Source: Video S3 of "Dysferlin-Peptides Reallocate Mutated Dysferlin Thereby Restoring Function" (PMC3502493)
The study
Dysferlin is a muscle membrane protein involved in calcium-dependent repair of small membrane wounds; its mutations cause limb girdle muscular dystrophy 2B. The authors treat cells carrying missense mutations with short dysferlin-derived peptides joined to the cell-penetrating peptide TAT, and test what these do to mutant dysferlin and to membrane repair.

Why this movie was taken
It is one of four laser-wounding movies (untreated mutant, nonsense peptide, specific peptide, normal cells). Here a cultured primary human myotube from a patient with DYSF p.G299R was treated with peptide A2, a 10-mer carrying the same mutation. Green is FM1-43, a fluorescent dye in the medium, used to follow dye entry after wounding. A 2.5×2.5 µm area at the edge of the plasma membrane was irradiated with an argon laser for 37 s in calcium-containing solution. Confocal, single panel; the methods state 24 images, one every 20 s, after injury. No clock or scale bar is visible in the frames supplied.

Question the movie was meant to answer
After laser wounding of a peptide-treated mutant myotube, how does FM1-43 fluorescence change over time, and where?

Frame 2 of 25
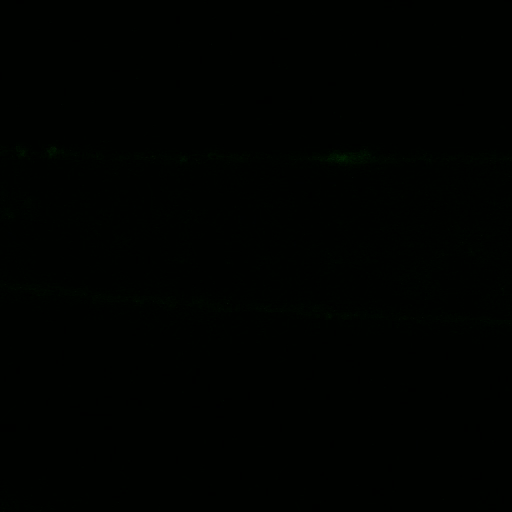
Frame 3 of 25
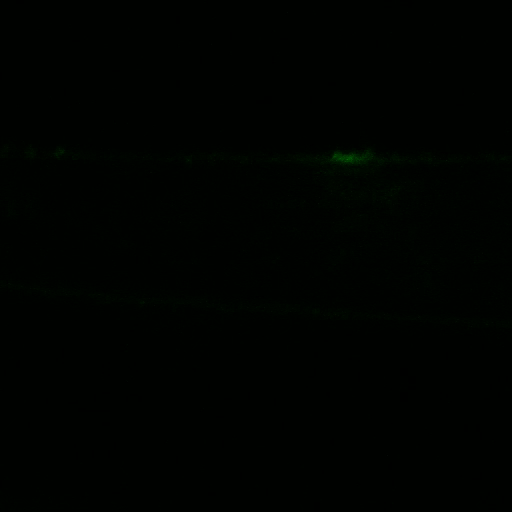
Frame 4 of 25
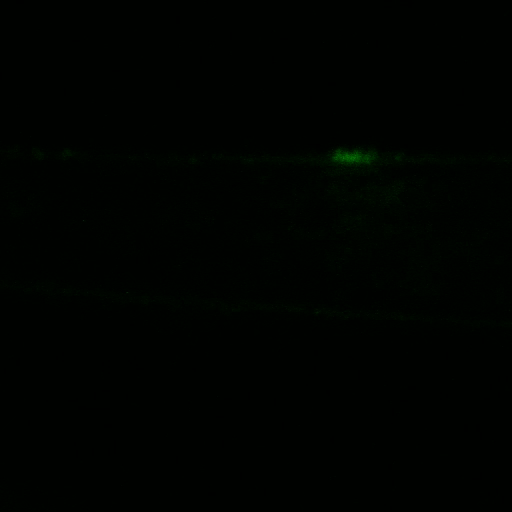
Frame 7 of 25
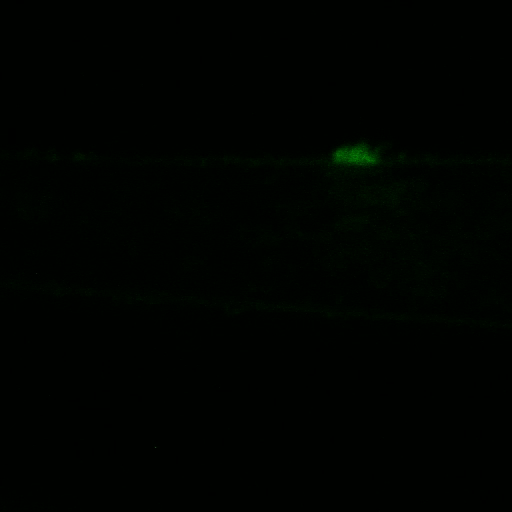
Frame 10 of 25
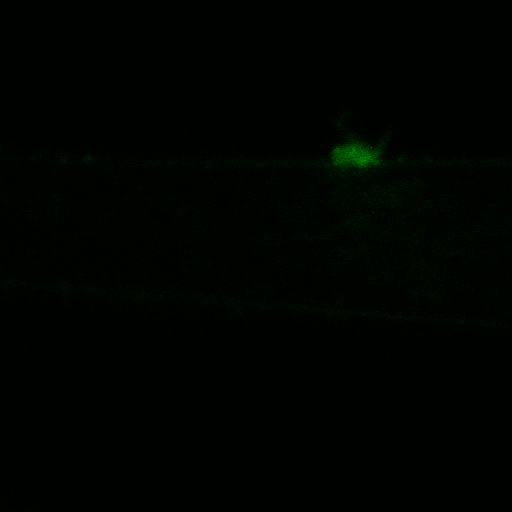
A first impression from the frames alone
Membrane spots on one flank travel toward the wound, fastest in the first frames, while the wound and the spot beside it hardly move. Seen: the far spots shift steadily toward the wound over the first frames and then slow, while the patch and the small spot on its other side keep their places. The earlier measurement reported distant spots moving more and the opposite edge following. Known: calcium entry can activate contraction in muscle cells. Inference: the flank may shorten locally, bringing membrane and cytoskeleton toward the wound and lowering tension there; an attachment on the other side could explain the one-sidedness. Bulk motion alone does not explain a fixed wound with moving spots.

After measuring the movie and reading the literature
Wounded muscle cell shortens lengthwise near its wound
In one laser-wounded muscle cell (1 of 4 laser movies), membrane spots and interior on the long side of the cell in view are drawn up to about 4.5 micrometres toward the wound over about seven minutes, fastest early, which looks like the cell shortening, although what drives it was not tested.

The movement is real in this cell, 1 of the 4 laser movies. Membrane spots left of the wound travel toward it along smooth, slowing paths. Spots starting at x=31, 60, 188 and 246 move 58, about 54, 35 and 21 pixels: the farther away, the larger the shift, up to about 4.5 micrometres on the figure's scale. The largest step, about 26 pixels, falls between frames 1 and 2, across the laser exposure.

It is not only the membrane. Interior texture and the opposite edge also move toward the wound, by less and with weaker correlation in early frames. A still zone near the wound and a moving left flank appear in the same frames, so drift alone cannot explain it.

The right flank is less clear. It hardly moves in the first frames, and some matches give 2 to 5 pixels away from the wound. Later, faint features drift left toward the wound, and the wounded-edge fit is similar to the left (-0.16 against -0.13 from frame 10), but the opposite edge there does not fit. Thus two-sided convergence is likely late in the movie, not shown throughout. The patch is not fixed either: it spreads about 21 pixels each way.

The best reading is lengthwise shortening near the wound. The cause is untested. Calcium-activated contraction is plausible: the bath has calcium, similar myotubes have sarcomeres and occasionally contract, and damaged zebrafish fibres contract. Against it, the cell narrows or keeps its width instead of widening, and the first step carries the left flank almost as a block, so passive recoil or pulling from outside the view remains open. Neither lower tension at the wound nor help to repair was tested.

There is no clear repeat in 0 of 3 other laser movies. The untreated and nonsense-peptide cells move little at first and later diverge or move away from the wound; in the latter, background debris stays within 2 pixels. The normal cell gives weak signs of shortening with widening, but is dim and shifts as a whole. No peptide effect can be claimed.

The paper reports dye entry in a box beside the injury and, in the passages and Figure 3 checked, no movement. The nearest opened paper describes late contraction of laser-damaged zebrafish fibres. What is added is an early, measured displacement field in one cultured human myotube: a new example of a known kind. A fixed measuring box would not follow the same cell material.

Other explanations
1. Passive recoil or release of the left end, or contraction of a part out of view, about 25%: for, block-like first step, narrowing, mainly left-sided early motion; against, later distance-dependent compression. 2. Stage drift or rotation alone, <5%: a still zone and moving left flank coexist in each frame; but S3 has no outside debris, so an added drift of a few px (the early outward right-flank motion) is possible. 3. Surface membrane sliding into the patch with still interior, <5% alone: interior and opposite edge move; some added sliding on the wounded edge about 15-20%, because that edge moves more. Bending gives the same gradient; edge curvature was inconclusive. 4. Focus change or tilt, about 5%: may explain narrowing, not 58 px of graded displacement. 5. Heat or photodamage contracture without calcium entry, about 10%. 6. A right-hand attachment: not needed, but not excluded, since the right flank moves little early.

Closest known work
Nearest: PMC5031802 (opened in passages): laser-damaged zebrafish myofibres with larger lesions form a patch, the patch slides, the cell shrinks and contracts with a calcium wave, then dies; no enrichment of general membrane markers, against bulk membrane flux. Same: muscle cell, laser lesion, patch, contraction. Left as new: a measured displacement field in one cultured human myotube, starting across the wounding step rather than late. PMC3274833 (passages): near-identical assay on dysferlin-deficient human myotubes; sarcomeres and spontaneous contractions, no wound shortening in those passages. PMC8877144 (passages): annexins A4/A6 travel along the sarcolemma to the wound; protein recruitment, not material motion. PMC7409186 (passages), PMC9431694 (opened, no match): repair cap, no cell shortening found. PMC11672324 (searched inside): wound-site contraction and tension in general. PMC10499977 (abstract only): membrane-damaging toxins cause hypercontraction, attributed to calcium influx.

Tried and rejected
Automatic tracks jumped between features in interior bands and path-following made spurious late branches; interior tracks included small and opposite values (x=421 -6 or -7, x=424 +3 to +5, x=201 +6). Only tracks matching visible ridges are used. S1 bands disagree: wounded edge right about +0.09 strain, opposite edge right -0.15 to -0.29 (corr 0.47-0.62); frame 1-2 left -0.05 (corr 0.29, null 0.12), then mid-flank motion -9.2 left and +13.5 right in frames 16-25. S2: late left motion -29.5 px (corr 0.30, null 0.17) with background debris moving at most 2 px. S4: strain -0.09 and -0.12 left, -0.20 and -0.15 right in frames 4-16 (corr 0.23-0.30, null 0.11-0.14), +0.11 right late; width 141 to 172 px mid-cell, but the patch itself moves left by tens of px and correlations are low, so not counted. S1 debris shifts about 10 px vertically, about 5 px lengthwise (first script failed).

